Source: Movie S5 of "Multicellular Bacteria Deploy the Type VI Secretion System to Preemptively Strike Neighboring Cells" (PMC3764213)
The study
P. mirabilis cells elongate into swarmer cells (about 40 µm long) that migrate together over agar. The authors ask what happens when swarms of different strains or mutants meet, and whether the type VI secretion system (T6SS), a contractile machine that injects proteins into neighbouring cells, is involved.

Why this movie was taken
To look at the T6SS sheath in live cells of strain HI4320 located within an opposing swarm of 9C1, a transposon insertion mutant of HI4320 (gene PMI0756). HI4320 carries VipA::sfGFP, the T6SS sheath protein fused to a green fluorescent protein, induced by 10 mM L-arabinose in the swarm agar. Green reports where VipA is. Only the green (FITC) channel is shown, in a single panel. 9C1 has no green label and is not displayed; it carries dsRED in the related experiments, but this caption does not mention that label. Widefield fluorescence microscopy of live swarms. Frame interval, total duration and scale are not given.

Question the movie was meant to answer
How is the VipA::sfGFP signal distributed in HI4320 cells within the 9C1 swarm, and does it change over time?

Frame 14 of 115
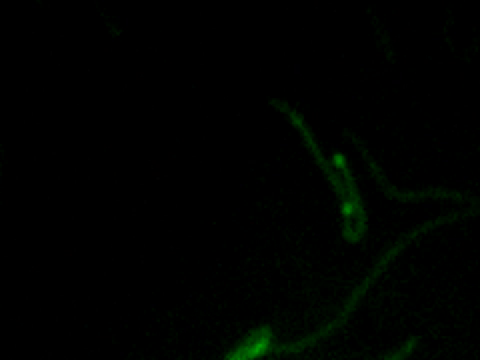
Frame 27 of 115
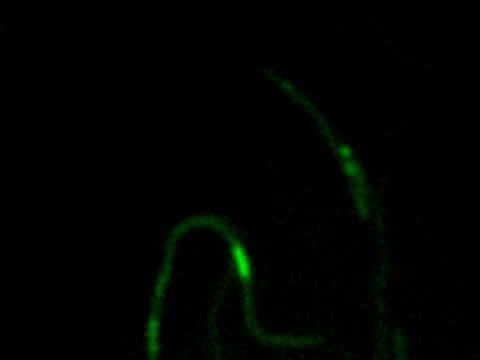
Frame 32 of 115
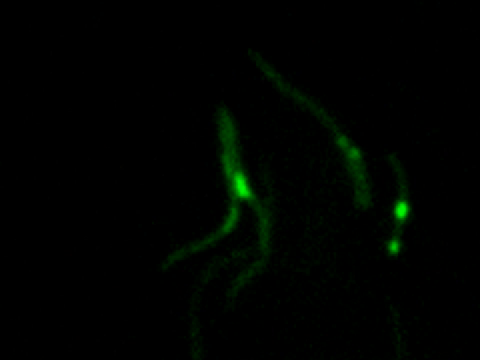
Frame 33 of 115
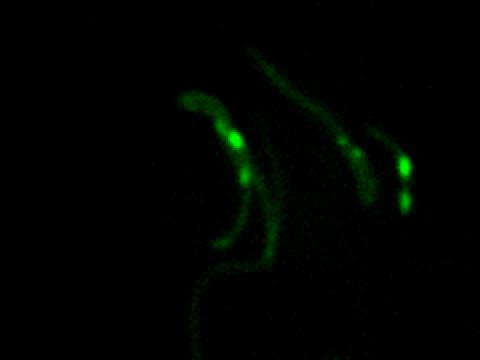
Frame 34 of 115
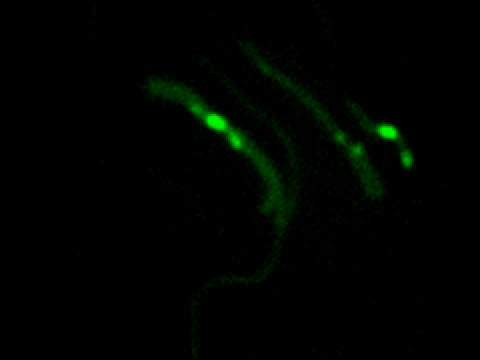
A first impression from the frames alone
The long late swarmer is probably the early hairpin cell, so one set of VipA foci may persist through nearly the whole movie. The notes treat these as separate cells, but their focus patterns match. Rough measurements on the contact sheets, corrected for the larger panels of the last sheet, put the polar-to-interior distance along the body near 96 units in frame 12 and 96-97 in frames 90 and 93. The interior-to-weak distance is about 80 early and 82-84 late, and the weak focus lies a short stretch from the far end in both. The two-focus swarmer, whose spacing also matches (about 27 early, 28 late), crowds toward the hairpin cell before defocus. In frame 84 a blurred patch and a blurred limb already lie close to where the two-focus cell and the long cell's tip are sharp in frame 87. The pair therefore probably stayed together through the defocus. If so, three foci kept their order and spacing through folding, unfolding and blur, which argues against frequent sheath turnover and makes the focus pattern a natural barcode for each cell.

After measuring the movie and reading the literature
Sheath-protein spots stay put for minutes
In two bacterial cells that could be followed, bright spots of secretion-machine protein stayed present for about two to three minutes, and probably over four if the cells seen before and after a blurred stretch are the same, although the movie was presented as showing spots that rapidly come and go.

Three tests the claim needs were not fully met. The cells could not be tracked without a break through the blur; the late cell's third focus is barely above body texture; and only one other long cell was available for comparison.

A working type VI sheath assembles, contracts and is dismantled, and the source paper presents this movie as showing puncta that appear and disappear as HI4320 attacks 9C1. The reader proposed that an early hairpin swarmer and a late straight one are the same cell, with three foci preserved.

The strongest result needs no link between early and late. The hairpin's polar focus was detected in 63 of 63 frames (8-70) and its interior focus in 43 of 49, the misses falling where the cell is folded or crowded; the large focus of the two-focus cell was found in 35 of 35 frames checked. The hit rate at displaced positions was 5%. Fig. 3D dates frames 24-37 of this movie at 3 s apart, so foci in both cells (2 of 2) lasted about two to three minutes.

The link itself is probable. Polar-to-interior distance is 121±5 px early and 127±2 late; interior-to-end is 132±5 and 136±4. The companion's two foci are 35.2 and 33.6 px apart, with similar mean brightness, although its small focus dims in frames 55-56. A bright long cell in the same movie has different gaps. The hairpin tip can be followed to frame 84.

Against the link, at refocus the tip jumps about 60 px one way and the two-focus cell the other, so a pause or fast movement must be assumed, and the companion was out of field for about ten frames. The late third focus passes the stricter threshold in only 1 of 6 frames, against 11 of 14 early; its position agrees (108-116 versus 104-108 px), but its presence alone is not convincing. I put same-cell identity at 0.87. If correct, two foci persist for about 260-270 s through folding and unfolding.

The cause is untested. Stable sheaths and aggregates of the induced fusion look alike here, and no firing-deficient or bleaching control exists in this movie. The result argues against frequent turnover at the visible foci of two cells; it does not show that these cells do not fire. A general barcode for every cell is not established.

The nearest paper opened, PMC5614524, reported stable TssB-sfGFP sheaths in P. mirabilis BB2000. What remains new is the same behaviour for punctate foci in HI4320 within a susceptible swarm, against the movie's own legend. Movies S2-S4 cannot test it.

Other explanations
1. A different three-focus cell entered during the blur (about 0.13). For: opposite jumps at frames 84-85, interior and far-end foci lost for about 20 frames, late weak focus at clutter level. Against: tip followed to 84, matching distances, same companion. My placement models gave chance matches of 0.1% (any length), 0.4% (same length) and 4% (stereotyped positions) when all three intervals are used; leaving out the weak focus, the interior position alone matches by chance in roughly 8% of equal-length cells (arithmetic, 20/255). The one other measurable long cell differs (75-85, 49-55, 131-140 px). 
2. Stereotyped focus positions shared by many cells: not excluded, only 1 comparison cell. 
3. Rapid disassembly and rebuilding at the same site between 3 s frames: about 0.05; polar focus never missing in 63 frames. 
4. Two foci swapped or merged while the hairpin is folded: affects frames about 18-38; the open frames 10-15 and 40-44 show both separately.

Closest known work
Nearest: PMC5614524 (opened at passages). P. mirabilis BB2000 with native-locus TssB-sfGFP: elongated sheaths 'stable over the course of the observation', contrasted with V. cholerae; fusion reduced T6S function. Same: species, homologous fusion, little turnover. Left as new: punctate foci in HI4320, inside a susceptible swarm, per-frame persistence of foci in moving cells, and the conflict with this movie's legend. 
PMC4594159 (opened at passages): Serratia TssB foci stable for seconds, with some change over 10 s. Differs in species and duration. 
PMC7545191 (opened at passages): non-contractile sheaths in V. cholerae mutants. Differs in genotype. 
PMC4123723, PMC5966378 (not opened): polar aggregates or complexes, the aggregate alternative.

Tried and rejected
Field shift at refocus: rejected, the two cells move in opposite directions. Finding the polar focus inside the blurred limb of frames 80-84: no peak. Simulated blur of frames 85-87: does not superimpose on frame 84. Flux ratio as identity test: too variable. Absolute detection of the late weak focus: failed against the on-body control. Paths dropped as misrouted or at the edge: interior-weak in 14, polar-interior in 14, 40, 41, 53, 55, 99. Barcode test in S2-S4: not resolvable. A universal-barcode claim is not kept: too few cells.

